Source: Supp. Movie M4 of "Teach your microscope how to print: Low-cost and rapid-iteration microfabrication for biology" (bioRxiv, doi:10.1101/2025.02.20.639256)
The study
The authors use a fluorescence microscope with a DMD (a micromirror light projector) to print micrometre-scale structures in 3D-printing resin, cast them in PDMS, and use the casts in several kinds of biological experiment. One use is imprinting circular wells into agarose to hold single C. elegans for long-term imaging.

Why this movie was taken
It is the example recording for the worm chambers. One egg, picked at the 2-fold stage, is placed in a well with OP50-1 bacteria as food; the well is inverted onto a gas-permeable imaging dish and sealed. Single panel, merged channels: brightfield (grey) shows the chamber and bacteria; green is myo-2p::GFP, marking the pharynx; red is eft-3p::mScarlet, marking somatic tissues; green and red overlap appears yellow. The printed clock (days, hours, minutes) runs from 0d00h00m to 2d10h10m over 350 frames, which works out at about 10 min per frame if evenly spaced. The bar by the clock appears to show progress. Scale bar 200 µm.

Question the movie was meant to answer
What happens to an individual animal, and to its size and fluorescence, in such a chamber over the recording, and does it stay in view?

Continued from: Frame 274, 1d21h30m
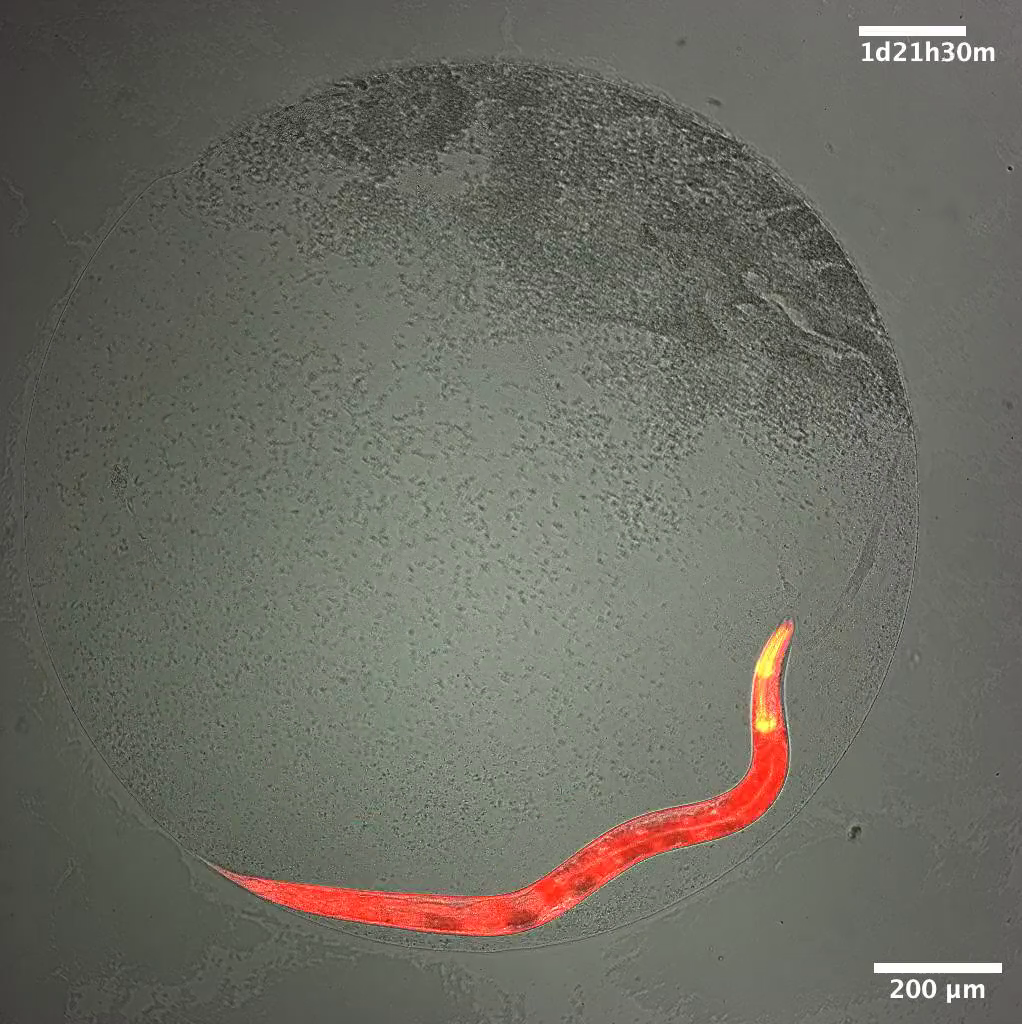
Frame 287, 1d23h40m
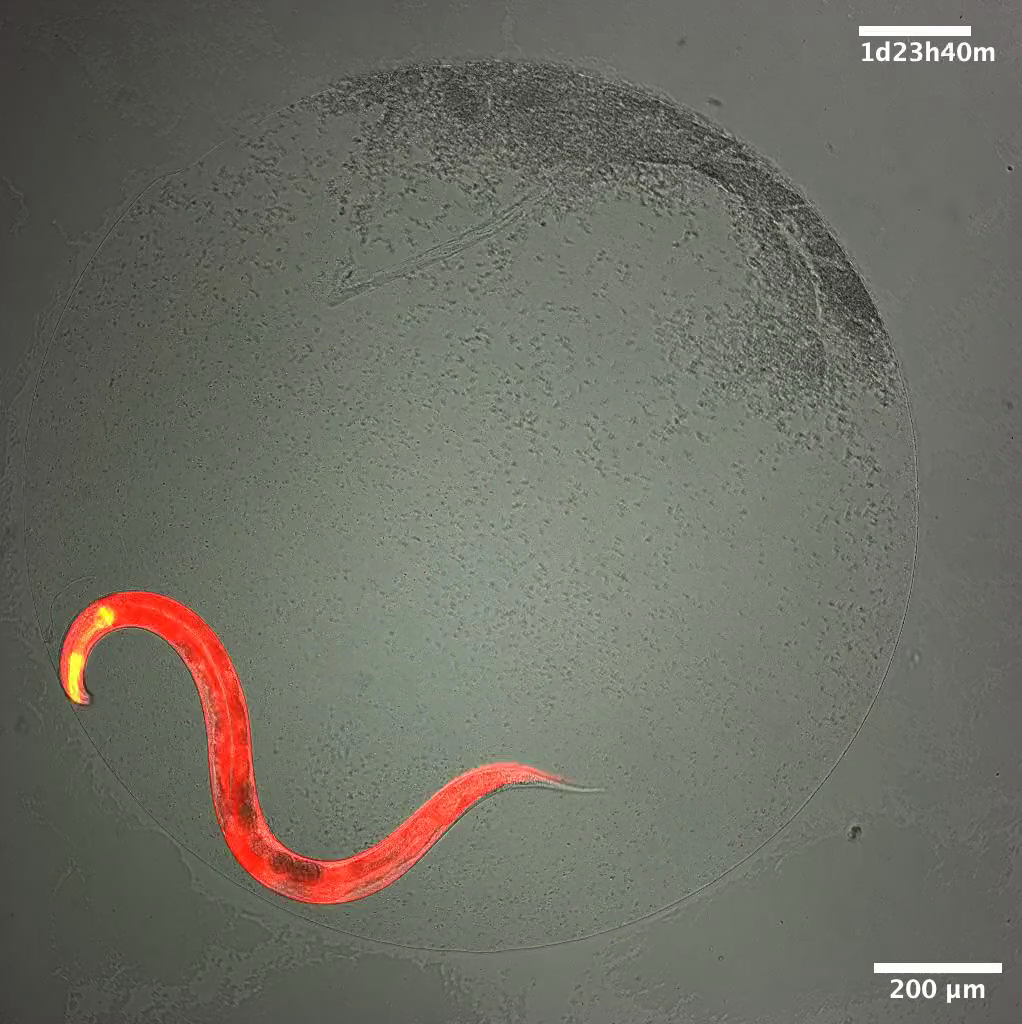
The young adult is now eating through its last dense food reserve while roaming the whole chamber. By 1d21h50m a cleared gap has opened inside the OP50-1 layer, so the worm probably visited between frames, and by the end only a thin crescent remains against the wall. The animal heads back toward that edge at 1d22h10m and 1d23h20m, but between times reaches the depleted opposite wall. This alternation suggests a mix of feeding and exploration; pumping is still not resolved.

Body length climbs again, from about 1240 to 1330 µm, so the adult is still converting food into growth after its last moult. The pharynx does not clearly change, so the gain is in the trunk.

The mid-body gaps in eft-3p::mScarlet grow larger and look granular. Some exceed 50 µm, the size of an egg, which favours germline, oocytes or embryos in the uterus over gut contents. None has been laid.

A translucent, double-edged strip lies near the lawn, in one place around 1d23h and another by 1d23h20m. It resembles the one that appeared after the last growth halt, so it is probably the cast cuticle, though fresh crawling tracks are possible.

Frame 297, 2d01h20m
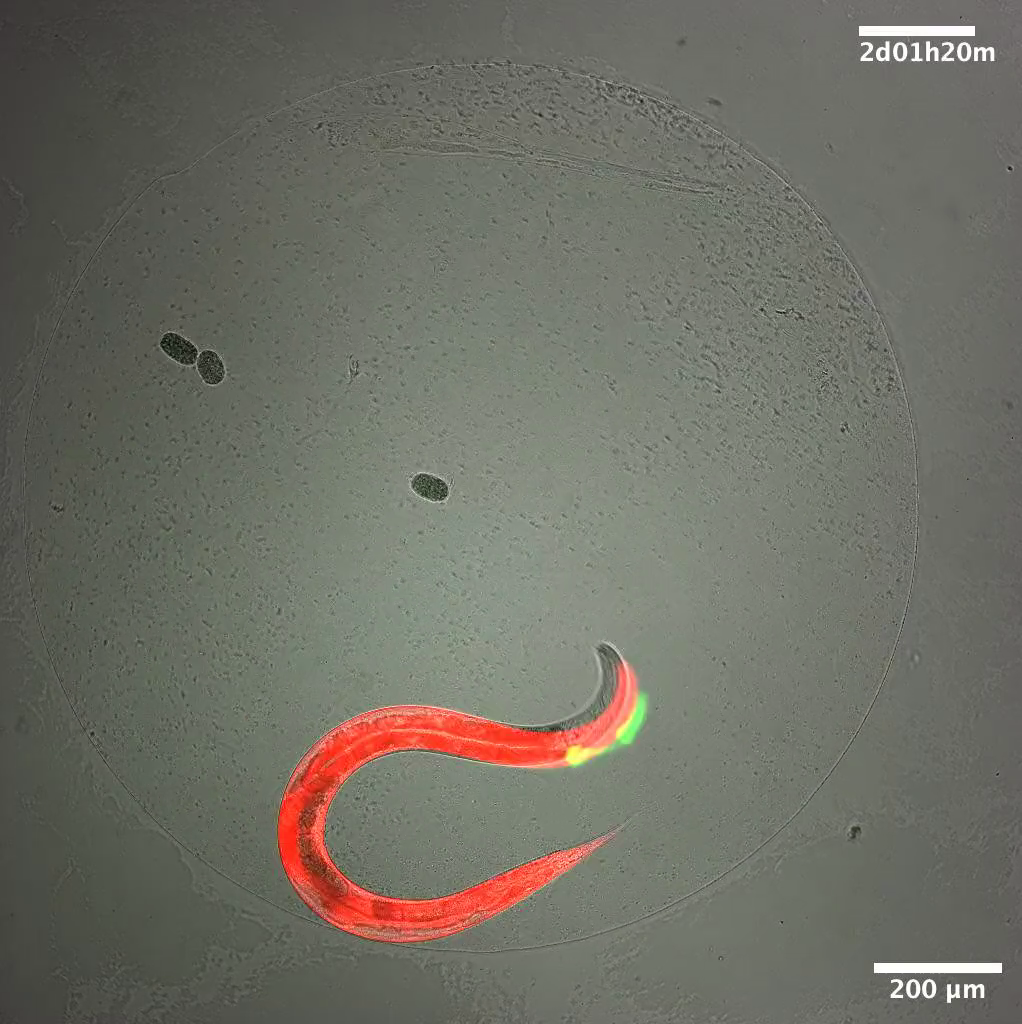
The worm has begun to reproduce, showing it is an adult hermaphrodite that made both sperm and oocytes, since it was reared alone. A single egg lies near its head at 2d00h10m and is later shifted around, probably by its crawling. Two more appear between 2d01h00m and 2d01h10m. Vulval muscles presumably expelled them, though laying itself falls between frames. Their smooth oval outlines, about 60 µm long, suggest shelled embryos, supporting the idea that at least some mid-body patches are embryos in the uterus. They lack visible reporter, unlike the founder late in its own shell, which fits embryos laid at a much earlier stage. Laying about 45 h after hatching supports a chamber near 25 °C.

OP50-1 collapses from a crescent to scattered remnants; the worm's head is inside it at 2d00h30m, so grazing probably finishes what ploughing disperses. The translucent strip keeps moving as a unit, favouring a cast cuticle.

Body length barely changes. Displacement of myo-2p::GFP from the head at 2d01h20m reflects movement between channel exposures.

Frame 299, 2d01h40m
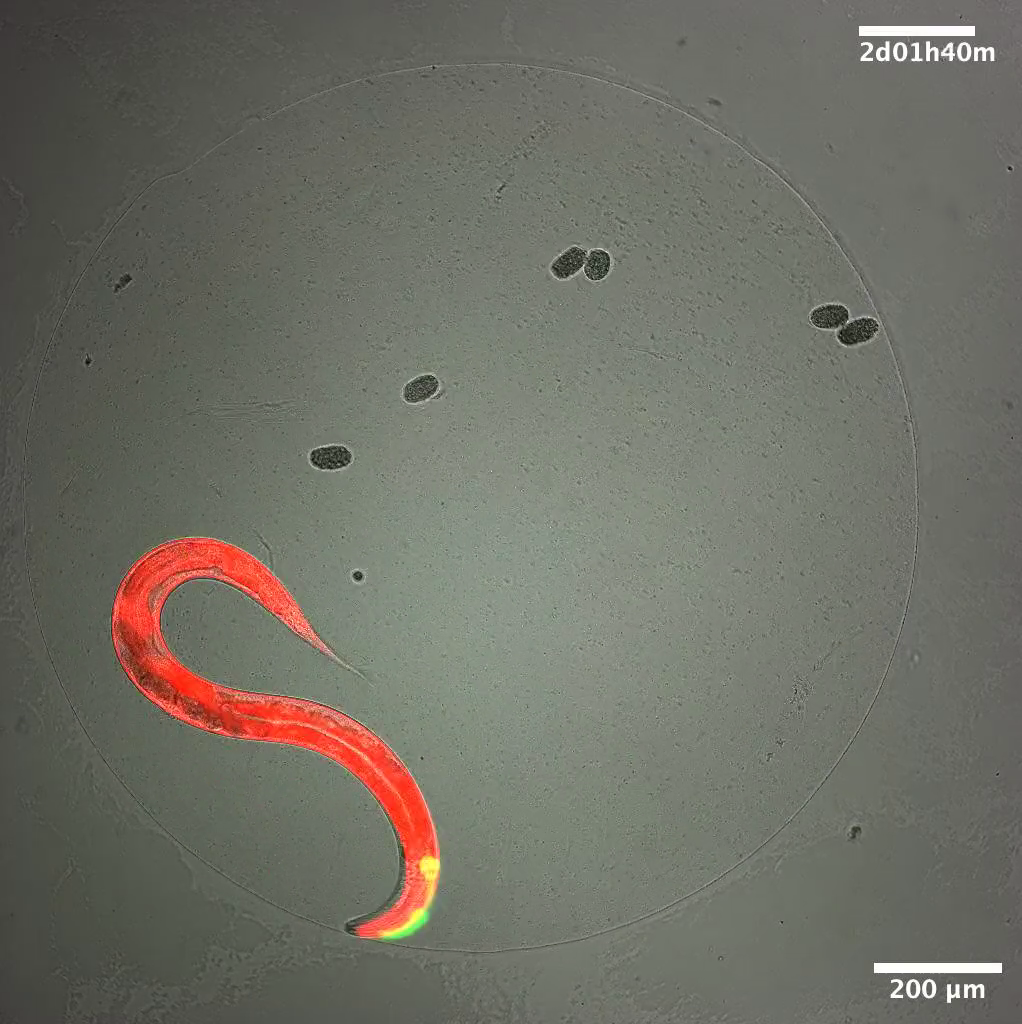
The hermaphrodite is laying in a burst: the chamber goes from three eggs to six within ten minutes, then stays at six for the next ten. Three embryos lie clustered beside the worm and the last food at 2d01h30m, so they were probably laid close together, though expulsion again falls between frames. In other studies, egg laying alternates between brief active bouts and quieter spells, with HSN neurons and vulval muscles driving each bout; one burst here fits but cannot establish that rhythm. Dark patches persist in the mid-body, so the uterus probably still holds embryos.

OP50-1 is now almost exhausted. The remnants along the far wall thin by 2d01h30m and are nearly gone ten minutes later, leaving sparse specks. Grazing and dispersal by the moving body both probably contribute. The adult crosses to the opposite side in that time, and its crawling, or the flow it stirs up, probably rearranges the eggs into pairs and singles. Starvation could later suppress laying, but the worm still moves vigorously, confined, with no clear change in size or reporters.

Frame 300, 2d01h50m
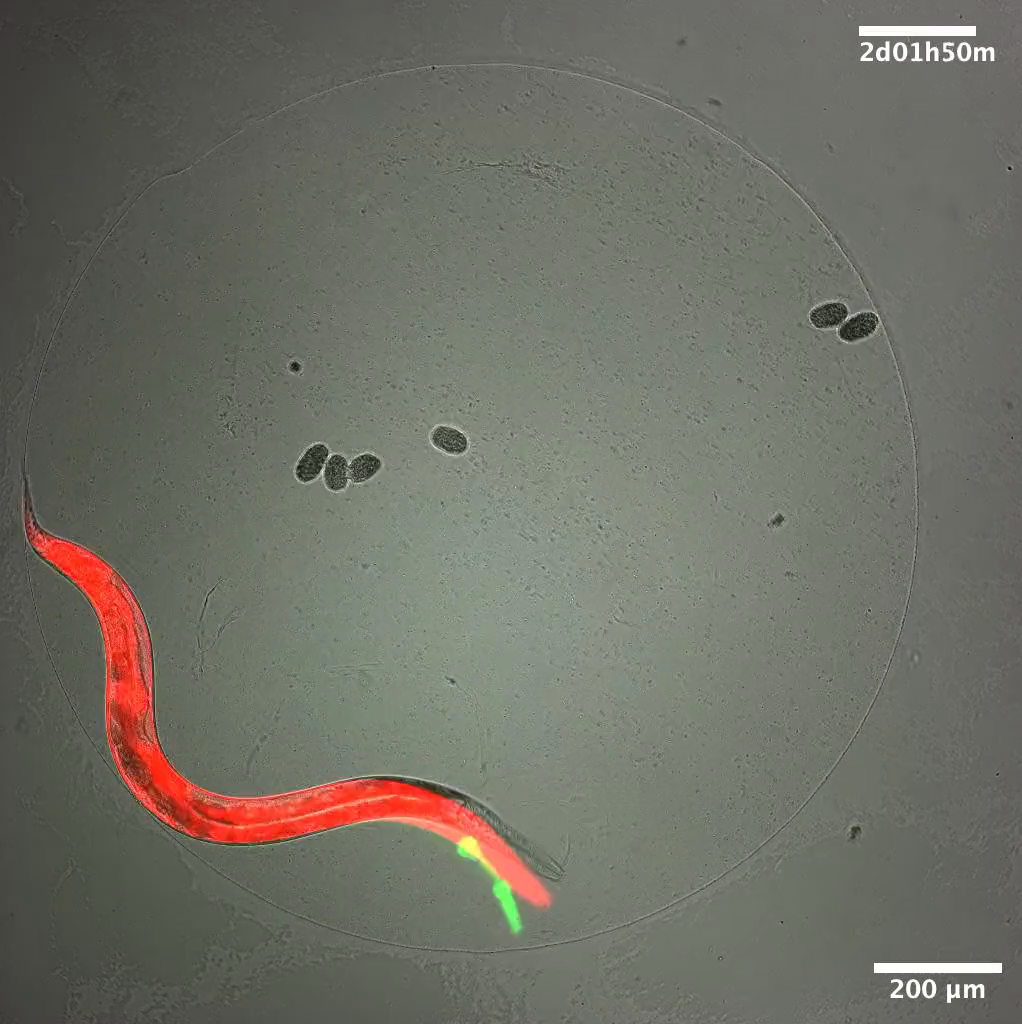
The hermaphrodite has paused laying but is still active, probing the space around its head now that food is nearly gone. The count holds at six eggs, so the burst was not followed by more laying in this interval, and dark mid-body patches suggest the uterus still holds embryos. One quiet interval is too short to blame starvation.

Its mid-body and tail line up across the channels, but brightfield, eft-3p::mScarlet and myo-2p::GFP catch the head at three different angles. The neck muscles were therefore swinging the head sideways between exposures while the rest of the body barely moved. Head sweeps like this are typical of exploring worms, but here they do not prove a search for food.

Four loose embryos have been regrouped into a trio and a single, probably pushed or carried by flow as the adult crawled, whereas the pair at the far wall hardly moved. No embryo shows visible reporter. OP50-1 remains only as sparse specks, and the adult stays confined, with no clear growth.

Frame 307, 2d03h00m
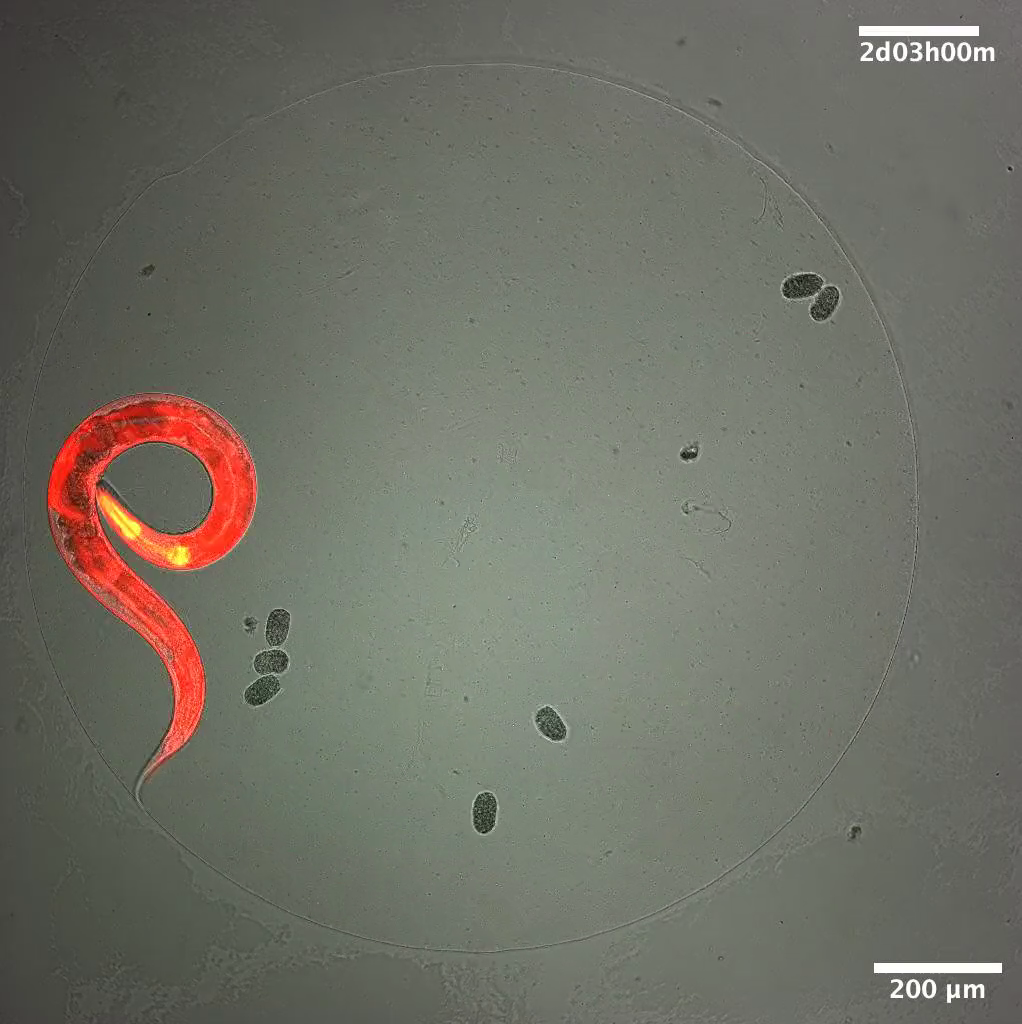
The hermaphrodite keeps reproducing, but slowly: the count stays at six through 2d02h40m and reaches seven by 2d03h00m. In well-fed worms, quiet periods last about 20 minutes between bouts of about five eggs (PMC5142809), so a gap of an hour or more is longer than the usual rhythm. Food loss is a likely reason, because hermaphrodites retain eggs when bacteria are absent (PMC12002139), though a newly laying adult may simply be slow. Dark patches still mottle the mid-body, so embryos probably remain in the uterus and the supply is unlikely to be the limit.

The adult stays vigorous despite having only sparse bacterial specks, crossing between opposite walls within ten minutes. It ends in a deep loop, with its head against its own mid-body. Body-wall muscles on the inner side must be strongly shortened there, perhaps during a turn, but one pose cannot establish that or the cause.

The embryos repeatedly disperse and regroup, so they are not anchored and are probably swept by the crawling body and the flow it creates. They remain oval and without visible reporter; none has hatched. Body size and pharyngeal myo-2p::GFP do not clearly change, and the animal stays confined.

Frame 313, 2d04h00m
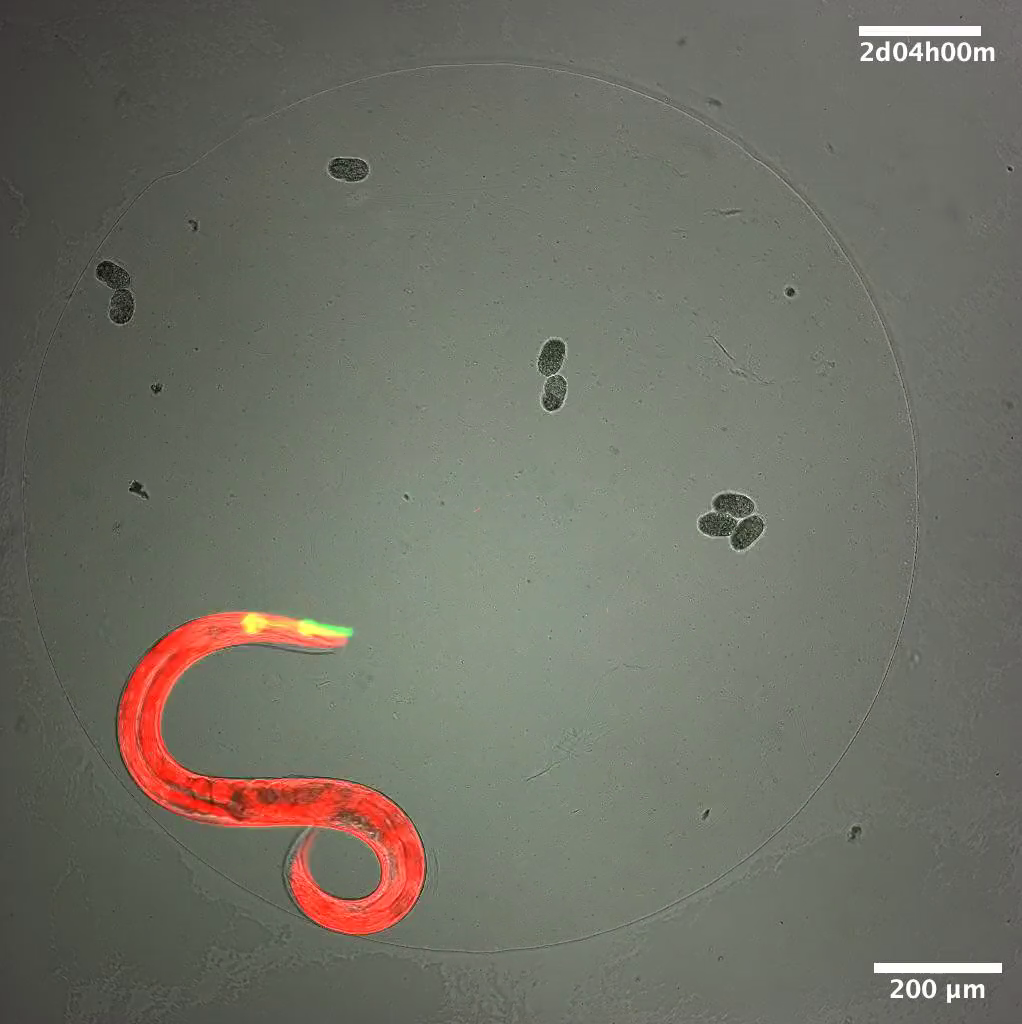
The hermaphrodite is still laying, but at only about one egg an hour: the count stays at seven until 2d03h50m and reaches eight by 2d04h00m. Dark patches line up in a row along the mid-body at 2d03h40m, probably oocytes or retained embryos, so slow release rather than an empty gonad seems likely. Scarce food is probably holding laying back, since single eggs spaced by an hour are not the usual pattern of short bouts with quiet periods of about 20 minutes (PMC5142809), but one animal without a fed control cannot show it.

Its muscles still drive it from wall to wall, now with almost no bacteria left. The crawling body moves its brood: all seven embryos lie along one side by 2d03h30m, then scatter again. At 2d03h50m its head presses against five blurred embryos while shifting between channel exposures, the best support yet for direct pushing.

The oldest egg was laid about four hours ago, and none has hatched or shows visible reporter. That is expected, since laid eggs usually need most of a working day to hatch even when warm. The adult shows no clear growth and stays confined.

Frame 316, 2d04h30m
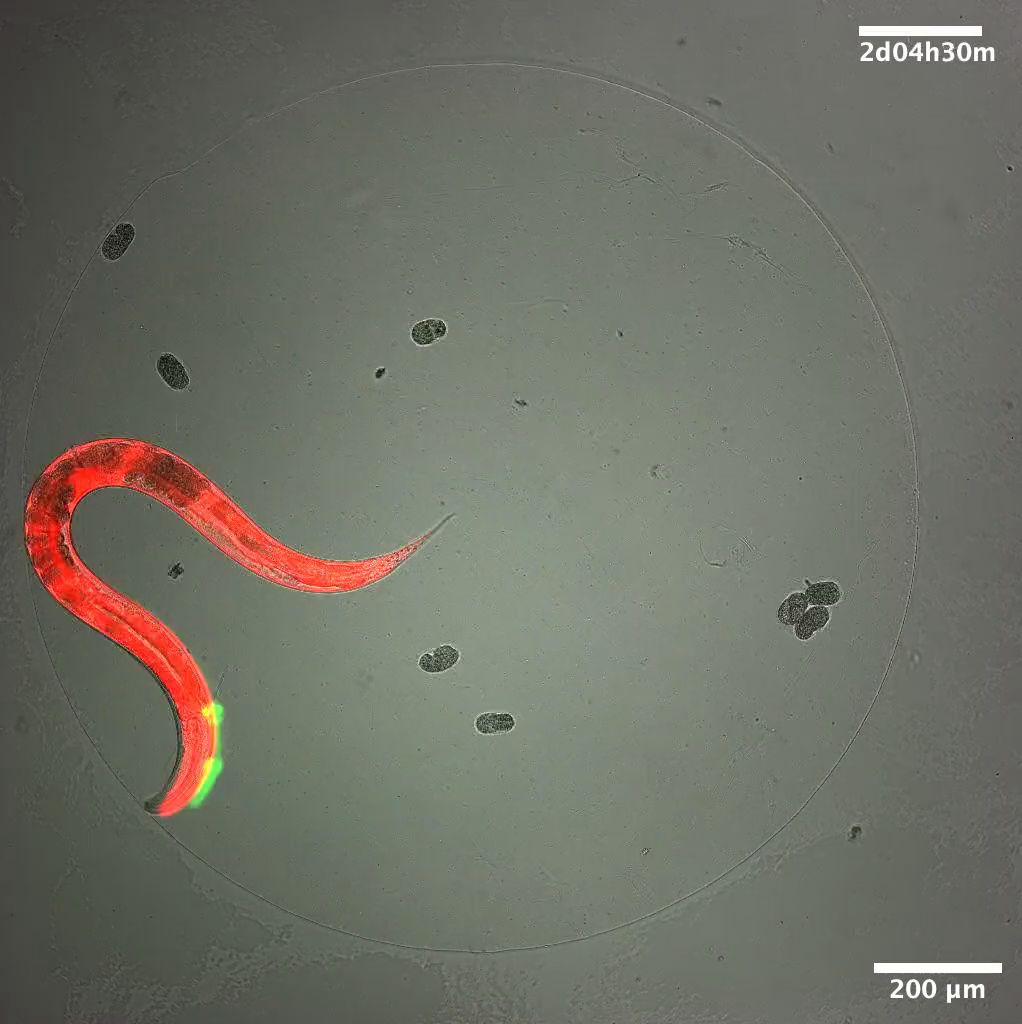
The oldest embryos are probably starting to take shape inside their shells. By 2d04h20m to 2d04h30m, several show a notch or pale cleft that makes the contents bean-like, where most had looked evenly granular. This resembles the comma stage, when epidermal cells enclose the embryo and begin squeezing it longer, and it fits the four hours or so since the first egg was laid. Rolling or focus could exaggerate the notch. No hatching or embryonic reporter is visible.

The hermaphrodite lays nothing more: the count stays at eight. Large granular gaps in eft-3p::mScarlet still fill parts of the mid-body, one over 100 µm long, probably embryos held in the uterus. Retention through scarce food remains possible, but half an hour is too short to tell.

The adult reaches the opposite wall by 2d04h10m and is back ten minutes later, scattering the brood. Its head swings between channel exposures at both later times, while the trunk stays better aligned. It shows no clear growth and stays confined.

